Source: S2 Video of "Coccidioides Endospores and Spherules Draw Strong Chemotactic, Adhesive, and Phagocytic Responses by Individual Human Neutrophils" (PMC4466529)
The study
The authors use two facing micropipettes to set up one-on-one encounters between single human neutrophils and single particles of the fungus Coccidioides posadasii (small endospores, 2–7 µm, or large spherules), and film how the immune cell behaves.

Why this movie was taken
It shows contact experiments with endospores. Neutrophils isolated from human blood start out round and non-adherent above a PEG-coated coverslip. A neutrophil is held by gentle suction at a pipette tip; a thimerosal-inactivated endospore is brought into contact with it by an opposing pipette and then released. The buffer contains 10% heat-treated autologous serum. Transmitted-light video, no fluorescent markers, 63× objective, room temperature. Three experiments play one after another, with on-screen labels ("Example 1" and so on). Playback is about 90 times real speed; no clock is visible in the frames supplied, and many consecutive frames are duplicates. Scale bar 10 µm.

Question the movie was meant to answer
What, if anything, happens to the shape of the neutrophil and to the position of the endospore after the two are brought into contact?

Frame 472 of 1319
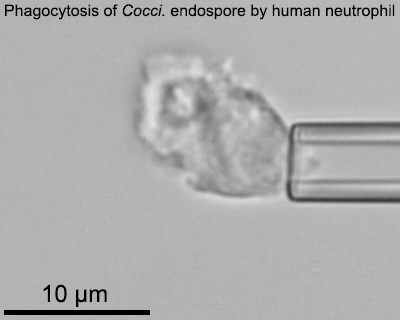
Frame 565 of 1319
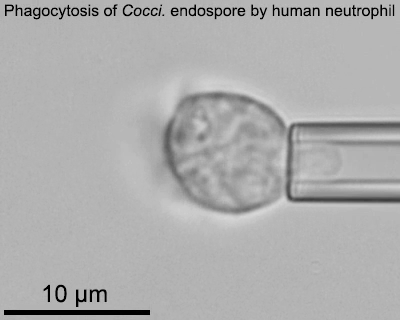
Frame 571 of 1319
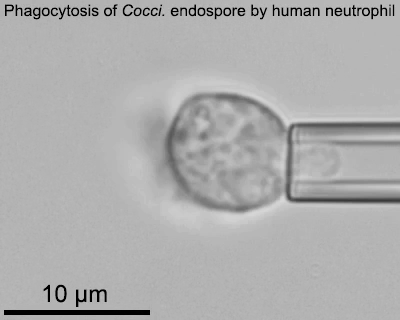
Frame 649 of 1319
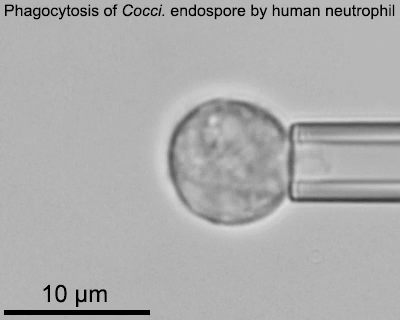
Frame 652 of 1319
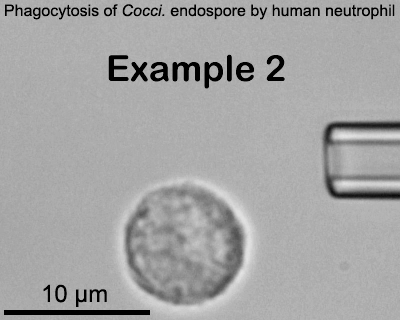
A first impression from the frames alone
Each neutrophil first pushes the endospore away on a stalk-like protrusion, then pulls it in. Seen: after the pipette is gone, membrane fills only the gap under the spore while the spore's dark inclusion moves about 1.5-2 µm farther from the cell or pipette mouth; only afterward does membrane surround it and the motion reverse. Cell 3 is clearest: a narrow stalk joins the body to a still uncovered, round spore at 1167. Established: a small outward push has been measured with zymosan and depends on opsonization [PMC3551912]. Inference: actin assembles beneath a bound patch before the cup rim advances, perhaps because engaged receptors are weakly anchored. The push looks larger than the reported zymosan value (about 0.8 µm), but swinging of a loosely tethered spore contributes an unknown part.

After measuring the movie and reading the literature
Neutrophils push fungal spores out before engulfing them
In 3 of 3 filmed encounters the neutrophil first pushed the attached fungal spore outward by about 1.3 to 1.7 µm on a small protrusion and only then surrounded it and drew it in, which is what the source paper itself reports and measures.

When a resting human neutrophil meets a Coccidioides endospore, it first moves its prey the wrong way. In 3 of 3 encounters in this movie the spore rests beside the round cell, a tuft of membrane grows beneath it, and the still-bare spore moves outward. Membrane then climbs around it and the cell rounds up with the spore in or at its body.

What could not be tested comes first. The movie is unlabelled, with no drug, opsonin or bead control, so the cause (actin under a weakly anchored patch) is inference. An automatic test of whether membrane appears before motion came out the other way in the two cells where it gave both onsets, and never detected membrane in the third. By eye a small tuft is visible before the main shift in all three, and the detector ignores that close zone, but the order rests on eye alone.

The displacement itself is measured. The distance from spore centre to the far side of the cell was steady, then rose by at most 1.72, 1.66 and 1.61 µm. With all fits kept and a three-point median, the rises are 1.69, 1.63 and 1.29 µm, so cell 3's single-frame peak is inflated. The same shift appears relative to the pipette mouth, so it is not drift. Swinging occurs, about 41° in cell 3, but hardly changed the distance before the push. Foreshortening is unlikely in cells 2 and 3, less certain in cell 1. The inward phase was seen, not tracked.

It is not new. The source paper describes a 'pedestal' that 'at first pushed the target outwards' and says so in the caption of this movie. Fig 4 shows it, Fig 7 defines and plots the maximum push-out distance, Fig 8 plots three endospores and three spherules, and Fig 10 compares group means with IgG beads. The paper cites receptor-cytoskeleton linkages for variation in push-out. Related work reported 0.77 and 1.03 µm for zymosan and modelled weak anchoring. The larger values here lie inside the source paper's plotted range and come from chosen examples.

In the other movies nothing was measured: S3 shows a membrane collar under a spherule, S4 is unclear, S1 is confounded by chemotaxis. All that remains is that 1 of 3 cells used a narrow stalk, already visible in Fig 4. Real, but fully reported.

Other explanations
1) Swinging of a loosely tethered spore. For: cell 3 falls from 1.61 to 1.29 µm when smoothed, so swing or fit noise contributes. Against: before the push, cell 3 swung through about 41° with distance SD 0.16-0.21 µm, and angle-distance correlations are weak (-0.32, 0.22, 0.33). About 4% as the main cause.
2) Foreshortening of an out-of-plane spore. For: spore focus changes throughout, and cell 1 was badly out of focus earlier. Against: in cells 2 and 3 the baseline centre-to-edge distance (2.79, 2.89 µm) already exceeds the spore radius (about 1.8, 2.1 µm). Not excluded by this argument in cell 1. About 2%.
3) Drift, flow or pipette motion. Against: same shift relative to the pipette mouth, which moves 2-3 px, and a flat baseline. For: the onset test flagged displacement first in 2 cells. About 1%.
4) Residual chemotaxis. Against: Table 1 gives 0 of 21 chemotactic responses to endospores in heat-treated serum. The authors do call the protrusion chemotactic-like.

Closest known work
Nearest: PMC4466529 (source, opened): the same finding from the same movie, with group statistics; nothing of the main claim is left as new.
PMC3551912 (opened): zymosan pushed out 0.77±0.29 µm with 52°C serum and 0.11±0.13 µm when pre-opsonized with 48°C serum; same pedestal, different target.
PMC3029235 (opened): zymosan 1.03±0.3 µm versus 0.12±0.14 µm for antibody targets, with the weak-anchor model that the first reader proposes.
PMC3056606 (Lee 2011): not in the open collection, known only through citation.
PMC2820528 (fungipod, not opened, abstract opening only): actin-dependent stalk of dendritic cells on yeast cell walls, lasting hours; different cell.

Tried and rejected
First ring tracker slid onto the cell edge; second used mis-centred fixed cell circles; both replaced by per-frame cell fits. Cell-1 fits that jumped were excluded, then everything was recomputed unfiltered: cells 1 and 2 hold, cell 3 drops to 1.29 µm. An automatic membrane-onset detector failed to find tufts that are visible by eye, so its negative result does not count as absence, and it gives no support either. 'Larger than zymosan' rejected as novelty: Figs 7 and 8 already show about 0.8-2 µm, the Fig 10B mean is zymosan-like, and movie examples are selected.

